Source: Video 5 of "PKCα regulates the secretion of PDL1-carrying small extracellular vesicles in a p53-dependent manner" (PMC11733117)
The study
The authors put pH-sensitive fluorescent reporters into human non-small cell lung cancer cells (H1299 and H1975) and film them live, to study how small extracellular vesicles carrying PD-L1 are released and how this compares with vesicles carrying the markers CD63, CD81 and CD9.

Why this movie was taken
It is the CD9 example in a set of movies, one per reporter. It shows an H1299 cell expressing CD9-pHluorin, in one greyscale panel. pHluorin is dim in acidic compartments, such as the lumen of multivesicular bodies, and brighter at neutral pH, so it can report an acidic compartment opening to the outside at the plasma membrane. Live wide-field fluorescence at room temperature in Ringer buffer; no drug is mentioned for this movie. The printed clock runs from 00:00 to 03:18 (apparently min:s), 100 frames, so about 2 s apart. No scale bar is given.

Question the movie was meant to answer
Does CD9-pHluorin fluorescence change at the cell surface over time, and if so where, how abruptly and for how long?

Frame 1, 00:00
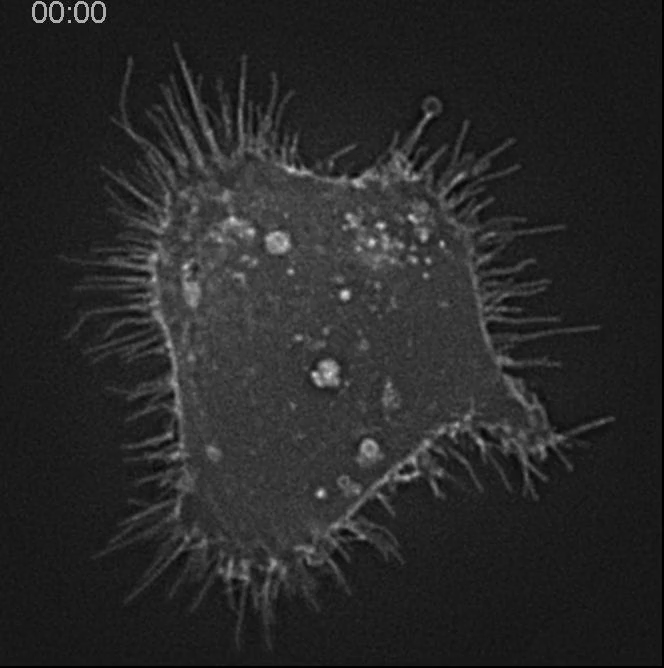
This H1299 lung cancer cell carries CD9, a four-pass membrane protein, fused to pHluorin. For the reporter to work, pHluorin must sit on the side of the membrane facing the lumen or the outside. Cells in general cycle CD9 between the plasma membrane and endosomes, and some is sorted onto the vesicles that bud into acidic multivesicular bodies, where protons quench pHluorin. If such a body fuses with the plasma membrane, its lumen neutralises and a spot should flare within one or two frames. It would then fade as CD9 spreads through the membrane or vesicles drift off, or persist if vesicles stay attached.

At the start, most visible CD9 is at the neutral cell surface: it outlines the margin and the many thin filopodia or retraction fibres, one ending in a round swelling, and gives the spread cell body an even haze. That standing surface pool is the background any fusion must exceed. Small puncta cluster near one margin, and a few larger round bodies, some ring-like, lie over the cell body. Being already bright, they are probably weakly acidic endosomes, macropinosomes, surface blebs or membrane folds, or vesicles already outside. A single frame cannot identify a fusion; that needs a sudden onset.

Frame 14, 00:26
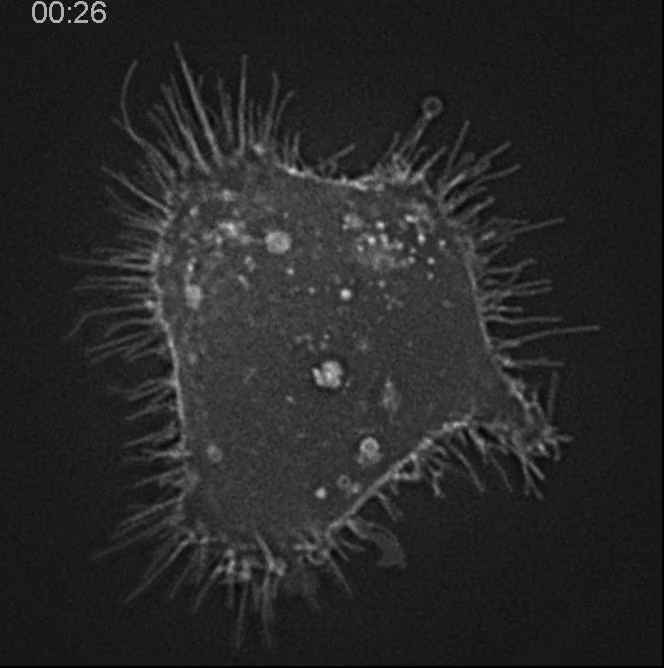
The cell probably opens one acidic CD9 compartment at its surface in this interval. At 00:22 a compact CD9 punctum appears between two frames in a quiet part of the cell body, beside the bright solitary punctum, where nothing was visible before. It reaches about 40% of that neighbour's brightness above background and stays put, with about 85% of its starting signal left at 00:26. Nearby structures do not change and no carrier is seen approaching, so focus drift is unlikely; this is what neutralisation of an acidic lumen on fusion with the plasma membrane should look like. No halo of spreading CD9 surrounds it, so part of the cargo may be held on vesicles at the site. A multivesicular body fits, but CD9 alone cannot exclude another acidic carrier.

Elsewhere, small CD9 carriers in the puncta-rich regions shift over seconds while the larger round bodies hardly move, as endosomes moving on microtubules or jostled in the cytoplasm would.

At the edge, a thin CD9-bearing sheet fills out among the lower fibres, probably an actin-driven lamellipodium or ruffle. After 00:12, a long protrusion at the pointed corner swings from outward to upright, so it is not anchored along its length.

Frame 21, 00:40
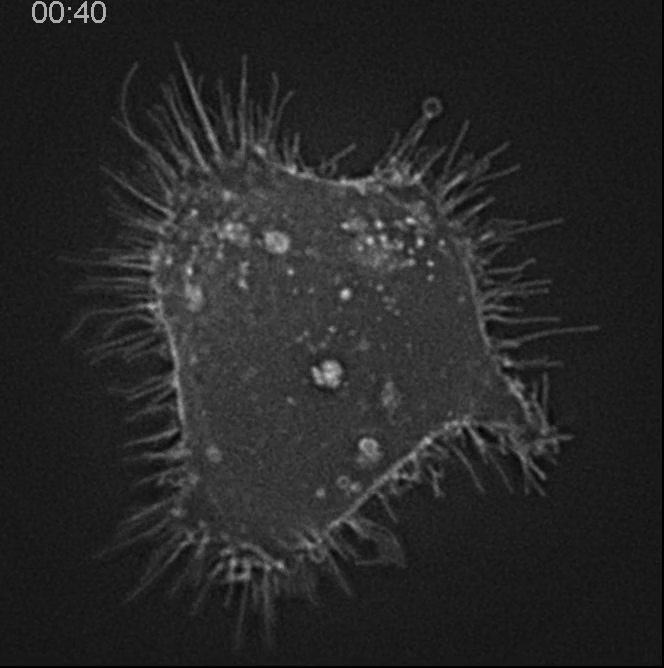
The CD9 released at the 00:22 flare is leaving its site slowly, or losing fluorescence there. The punctum stays where it appeared and falls to about half its starting brightness by 00:40, still without a visible halo. Diffusion of freely mobile CD9 through the membrane should clear a spot this small within seconds, so some CD9 is probably held there, for example on vesicles trapped beneath or attached to the cell. No second flare appears.

A different punctum, near the lower concave margin, dims without a preceding flare. It holds its intensity until about 00:26, then fades smoothly to about half by 00:40. Neighbouring round bodies and the solitary punctum stay much as they were, so bleaching or a general focus shift is unlikely. An endosome re-acidifying or moving out of focus would fit, as would loss of CD9 from a structure already open to the outside.

Small carriers keep rearranging near the upper margins, consistent with endosomal traffic. At the lower edge, the thin sheet changes from a filled, crescent-like flap to a broader, fainter one with a distinct rim, probably a ruffle unfolding as actin reshapes the membrane.

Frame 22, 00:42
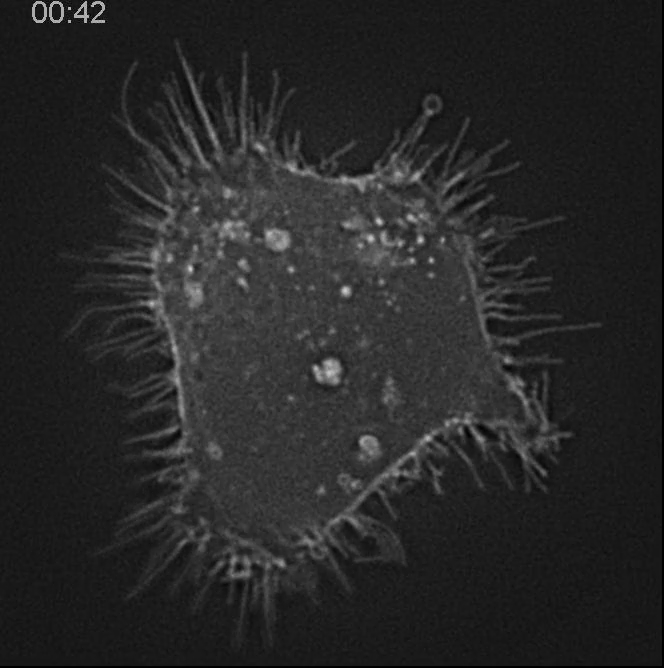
The cell shows no new CD9 release over these 2 s: no spot flares from background, and the bright solitary punctum and the large clustered body below it keep their brightness. The site of the 00:22 flare stays lit at about half its starting level, as expected if some of its CD9 is retained. The fading punctum near the lower concave margin dims a little more, continuing its smooth decline.

Small CD9 carriers do rearrange. In the crowded region near the upper margin, several puncta change spacing and some now form a short arc, while on the opposite side a blurred, elongated pair resolves into two compact spots. The whole cell, fibres included, shifts slightly together, probably stage drift, so only these relative movements count as traffic. They fit endosomes stepping along microtubules or jostling in the cytoplasm, and intensity shared between neighbouring carriers could mimic small brightness changes. The ring-like body near the lower margin looks more filled, but a slight focus change could explain that without any change in its pH.

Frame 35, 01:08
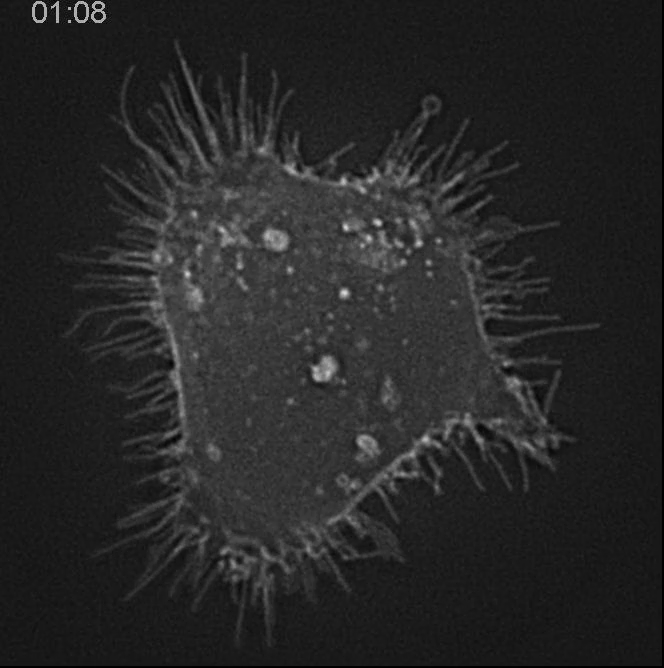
The cell shows no second abrupt CD9 release over these 26 s. The 00:22 flare site keeps fading slowly in place, to about a third of its starting brightness by 01:08. Its signal has therefore lasted 46 s, long for CD9 simply spreading into the membrane.

Between the solitary punctum and the large clustered body, about half a dozen faint CD9 puncta persist while shifting among themselves. One draws out and brightens briefly around 00:52 to 00:56, then resolves into two by 01:00. Such motion marks these as mobile carriers, probably small endosomes, separating or passing in focus rather than fusing. The solitary punctum stays bright and nearly fixed, as a docked or attached structure would, though its origin is unknown.

Near the upper margins, CD9 carriers keep regrouping: one compact pair becomes a short, broken line, and the opposite cluster forms chains around darker gaps, possibly unlabelled organelles. The punctum near the concave margin falls to about a quarter of its early brightness by 01:00, then begins to recover.

The thin sheet among the lower fibres narrows and folds by 01:08, while a smaller sheet is now evident between fibres on the upper flank. This fits actin-driven ruffles extending and collapsing locally.

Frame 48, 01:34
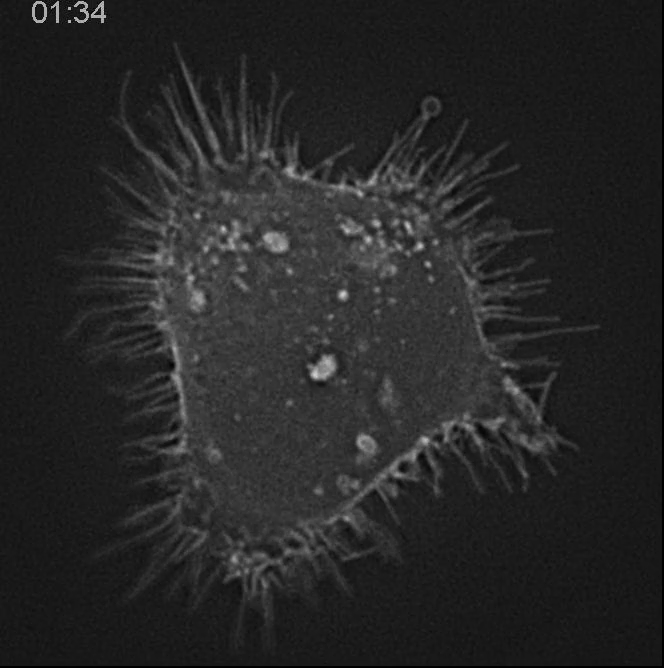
The cell releases no further CD9 abruptly: nothing flares from background over these 26 s, and endosomal traffic is the main activity. The 00:22 flare site is now a faint trace, about a quarter of its starting brightness.

In the upper cluster beside the large round body, CD9 carriers first line up in short streaks, then separate from about 01:20 into many distinct puncta by 01:34. Carriers strung along microtubules and then dispersing could produce this, as could tubular endosomes breaking into vesicles, but neither is resolved here.

The faint puncta between the solitary punctum and the large clustered body keep shifting with little change in number, so they remain likely mobile endosomes. The solitary punctum stays in place but ends slightly smaller and dimmer, too gradually for a burst of CD9 dispersing. The punctum near the concave margin brightens steadily again. Recovery argues against its fade being permanent loss of released CD9 and favours a focus change or a reversible pH shift.

At the edge, the folded sheet among the lower fibres fades to a faint veil, probably a ruffle retracting or lifting out of focus, while the smaller upper-flank sheet remains. The swelling-tipped protrusion keeps its bulb.

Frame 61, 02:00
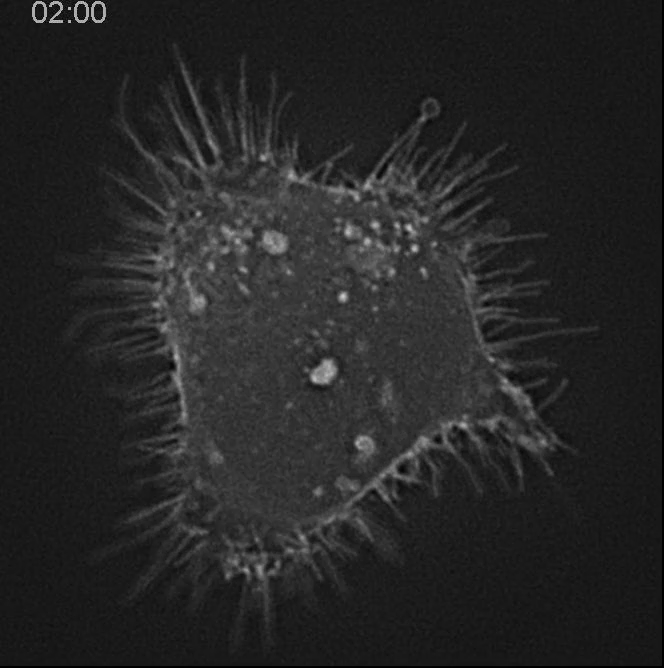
The cell shows no sudden CD9 release in these 26 s; endosomes or surface membranes change shape, but nothing flares from background. The clearest case is the round body near the left margin. The punctum just above it, joined at first only by a faint neck, gives way to a continuous CD9-bearing stalk by about 01:40, still attached at 02:00. This could be an endosome drawn into a tubule along a microtubule, but a bulb-tipped protrusion lying over the cell, like the one at the upper edge, would look similar.

In the upper-right cluster, carriers keep regrouping, and the two puncta just below it are replaced by one short, elongated spot from about 01:48, through either movement or merging. Both puncta were already bright, so this is not a flare. The faint puncta near the large central body remain, and the solitary punctum persists, so its earlier slight dimming has not become a loss. The 00:22 flare site is close to background, which puts the life of that signal at well over a minute. The punctum near the concave margin has regained about half its early brightness.

At the pointed corner, the mobile protrusion swings outward again, supporting a weakly anchored filopodium.

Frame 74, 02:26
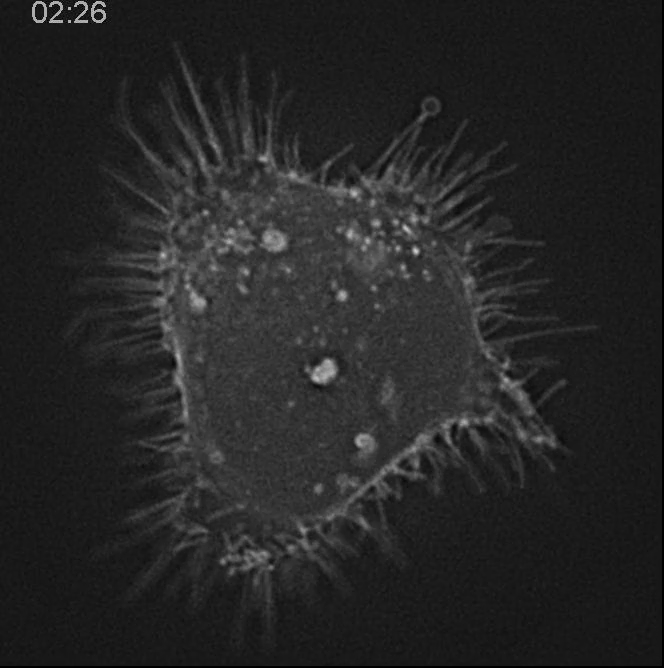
The cell releases no CD9 abruptly in these 26 s: no spot flares from background, and remodelling of existing membranes continues. The stalk on the round body near the left margin shortens and turns beaded. It is still long and continuous at 02:12; from about 02:18 its base thickens into a lobe, and by 02:26 the lobe is followed by one or two puncta in line. A tubule narrowing into beads or drawing back into an endosome would fit, as would a protrusion over the cell folding or leaving focus.

In the upper-right cluster, the elongated spot just below it gives way to separate puncta by about 02:18. This suggests that the earlier pairing was close apposition rather than lasting fusion, although carrier identity is uncertain.

The solitary punctum stays in place but dims further, with no visible halo. This slow decline fits bleaching, focus change or gradual re-acidification better than rapid dispersal after fusion. The faint mobile puncta below it become fewer towards the end, probably as small endosomes leave focus.

On the upper flank, the small sheet between fibres becomes more distinct, probably as a ruffle spreads or moves into focus.

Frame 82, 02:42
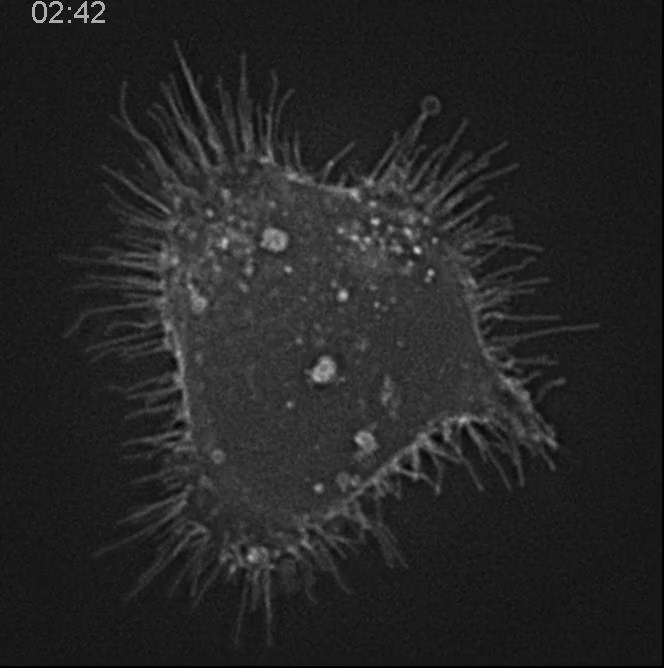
The cell shows no abrupt CD9 release in these 16 s; most of the new brightness is a focus change. By about 02:32, filopodia or retraction fibres sharpen around nearly the whole margin while puncta over the cell body become crisper, so the focal plane probably moved toward the attached surface. A fusion would brighten one site, not the whole cell. The solitary punctum sharpens and regains about a third of its lost brightness without moving, so defocus explains part of its earlier dimming. Slow bleaching explains some of the rest, since the whole cell body has dimmed by more than a tenth.

Some changes still look local. In the upper-right cluster, CD9 carriers keep changing spacing, consistent with continuing endosomal traffic. The round body near the left margin keeps its stalk, beaded at first and a thin continuous neck by about 02:40, so the beads and body probably belong to one flexible structure. At the lower edge, a lace of small CD9-bearing folds gradually condenses into a compact, rounded structure by 02:42. A ruffle folding up, perhaps closing into a macropinosome, could do this, though refocusing contributes.

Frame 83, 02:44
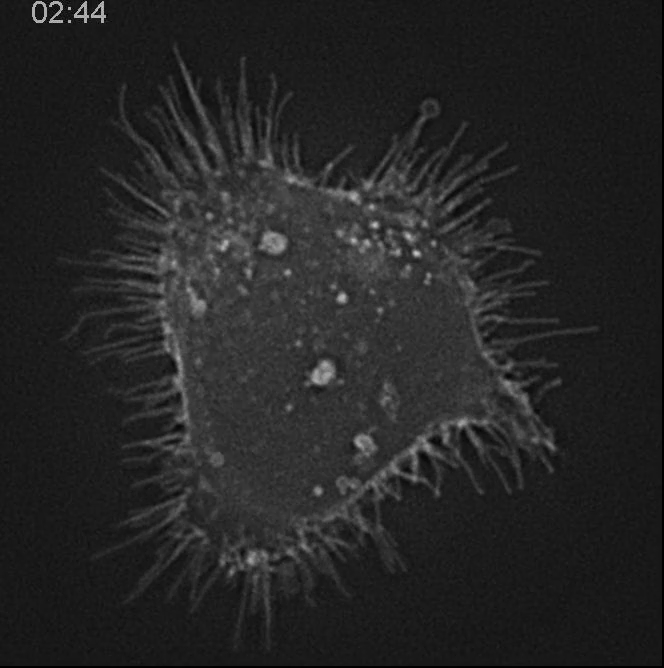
The cell releases no CD9 abruptly over these 2 s: no spot flares from background, and the solitary punctum keeps its position and brightness relative to its neighbours. The fibres and cell body shift slightly together, again probably stage drift, so only relative movements count as traffic.

The clearest such movement is between the solitary punctum and the upper-right cluster, where two faint, side-by-side puncta are replaced by two that lie farther apart. Small endosomes moving independently would explain this, although at this frame interval one could also have left focus as another entered. The pair at the cluster's lower edge dims slightly without a halo, too little to call a loss of CD9.

The left-margin body keeps its stalk. The large central body looks more filled and less ring-like, more likely through a small focus change than a change in its lumenal pH.

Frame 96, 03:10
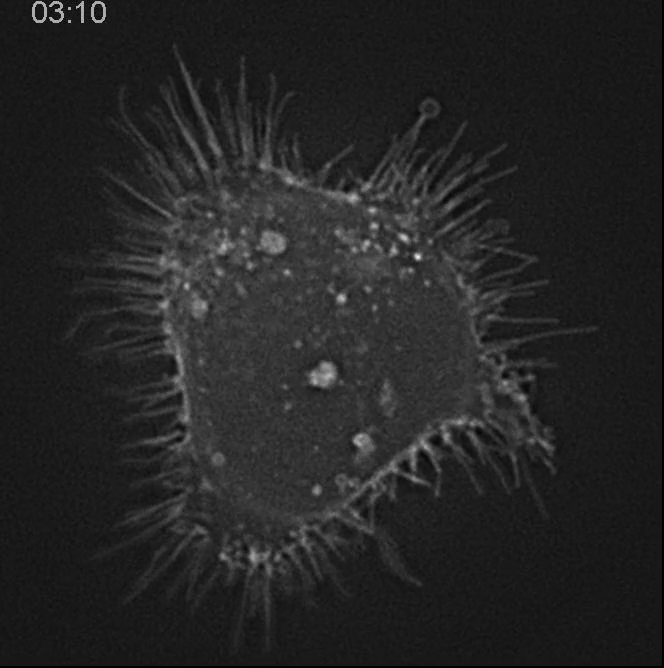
The cell shows no abrupt CD9 release in these 26 s; carriers keep regrouping and the edge remodels. At the outer end of the upper-right cluster, the punctum that was already the brightest gains a little more from about 02:58, with only a slight drift and no halo. It does not start from background, so a carrier settling into focus or overlapping another is likelier than fusion. Where the 00:22 flare occurred, a dim punctum builds over several seconds to about 02:54 and fades by about 03:02. Faint puncta lie beside the site just before, so a mobile carrier passing through is likelier than a second release.

The left-margin body keeps a beaded stalk until about 02:58, then by 03:04 to 03:10 is a round body with a separate punctum above it. A tubule pinching off a carrier could do this, but so could part of a flexible protrusion leaving focus.

At the lower edge, the compact structure opens into a beaded row of folds, which weakens my macropinosome suggestion. Nearby, a narrow fibre bundle widens into a leaf-like flap that lengthens outward, probably an actin-driven ruffle. The pointed corner becomes more folded, while on the right flank a filopodium now meets its neighbour at the tip.

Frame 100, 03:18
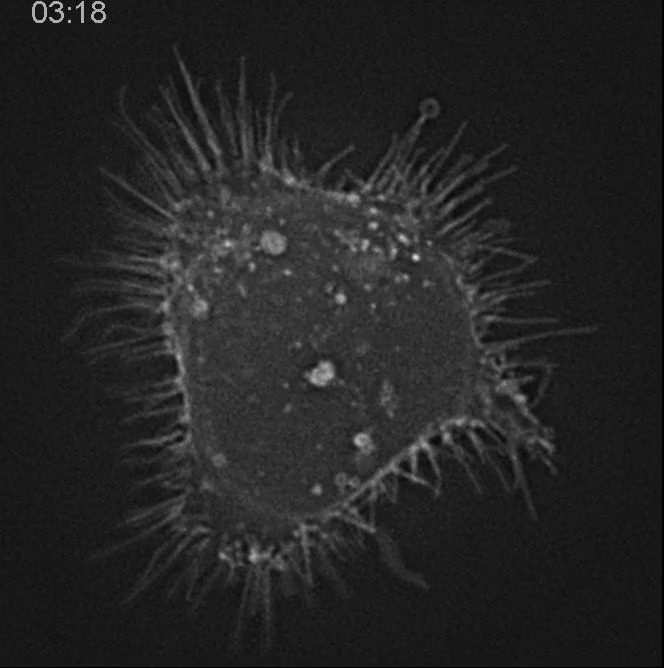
The cell ends the movie without a further abrupt CD9 release: over these 8 s, no spot flares from background. The brightest punctum at the outer end of the upper-right cluster stays in place and holds its brightness, without a halo. It can be followed back through the movie as a slowly drifting spot, so it behaves like a long-lived carrier or attached structure, not a burst. Smaller puncta on both sides of the upper cell body keep changing spacing, as moving endosomes would.

At the edge, the leaf-like flap becomes a bent, blunt-ended strap, probably a free ruffle folding. A fibre below the pointed corner swings inward, so it is also weakly anchored.

Over 198 s, then, CD9-pHluorin reports a standing surface pool, slow endosomal traffic, actin-driven membrane movement and one probable fusion. That event, at 00:22, rose within one 2 s frame from a dark site and faded in place over more than a minute. The slow fade near the concave margin largely reversed, so it is a poor candidate for release. One cell, filmed every 2 s against bright surface CD9, could still hide smaller or briefer fusions.

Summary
CD9 is a membrane protein shared between the plasma membrane and endosomes. In HeLa cells it is mainly at the plasma membrane and only dimly intracellular (PMC8289845), and here too surface CD9 outlines the margin, filopodia or retraction fibres, and spread body throughout. Its pHluorin tag is bright at the neutral surface and dim in acidic lumens, so an acidic compartment opening outward should flare suddenly. This H1299 cell shows one clear event of that kind. At 00:22 a punctum appears within one frame in a quiet part of the cell body, beside the bright solitary punctum, then stays in place while it fades over more than a minute.

Other CD9 changes are slower. Small carriers keep regrouping near the upper margins, probably as endosomes move, while larger round bodies and the solitary punctum stay nearly in place. A punctum near the concave margin dims smoothly from about 00:28 to a quarter of its brightness by 01:00, then recovers to about two-thirds. A focus change or reversible pH shift fits that better than release.

CD9-bearing sheets also spread and fold at the edge, probably driven by actin. Around 02:32, fibres and puncta sharpened across the cell, indicating refocusing rather than secretion.

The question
Yes: CD9-pHluorin rises locally and abruptly once. The site is over the cell body, away from the margin. The signal goes from background to full brightness within 2 s at 00:22, reaching about 40% of the neighbouring solitary punctum. It falls to about half after 20 s and a quarter by about 80 s, and is close to background after roughly 100 s, without moving and without a visible halo. This matches what an acidic compartment, probably a multivesicular body, would do on fusing with the plasma membrane, and similar fixed, sudden flares occur in the companion CD63 and CD81 movies. The movie does not identify the compartment or show vesicles leaving. The remaining surface changes come from moving membrane, such as the thin sheet at 00:42 and the bent strap at 03:18 among the lower fibres. One cell filmed every 2 s against bright surface CD9 cannot give a release rate and could miss small or brief fusions.

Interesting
1. The 00:22 flare outlasts what free spreading of CD9 in the membrane should allow, so vesicles may be held at the site. In HeLa cells, CD9-pHluorin events were shorter than those of CD63 and CD81 and were read as possible membrane deposition (PMC5839777), so H1299 cells may differ, or this event may be a long one. I am confident of the sudden onset and slow fade, and less so of the cause. Faster TIRF imaging, a pH-insensitive second tag and a brief external acid pulse during the decay would test exposure and retention.

2. The cell carries a ring-like, CD9-bearing swelling at a fibre tip from 00:00 to 03:18. It could be a migrasome-like body or an attached large vesicle. I am confident that it persists, but not of its identity. TSPAN4 co-labelling, longer imaging and correlative electron microscopy would test this.

3. Many puncta are already bright without a preceding flare, so CD9 may occupy weakly acidic endosomes or vesicles already outside. I am moderately confident that some are intracellular because they move independently. Brief external acid should quench exposed pHluorin and spare sealed compartments; ammonium chloride would then reveal acidic pools, and Rab5 or Rab7 would identify endosomes.

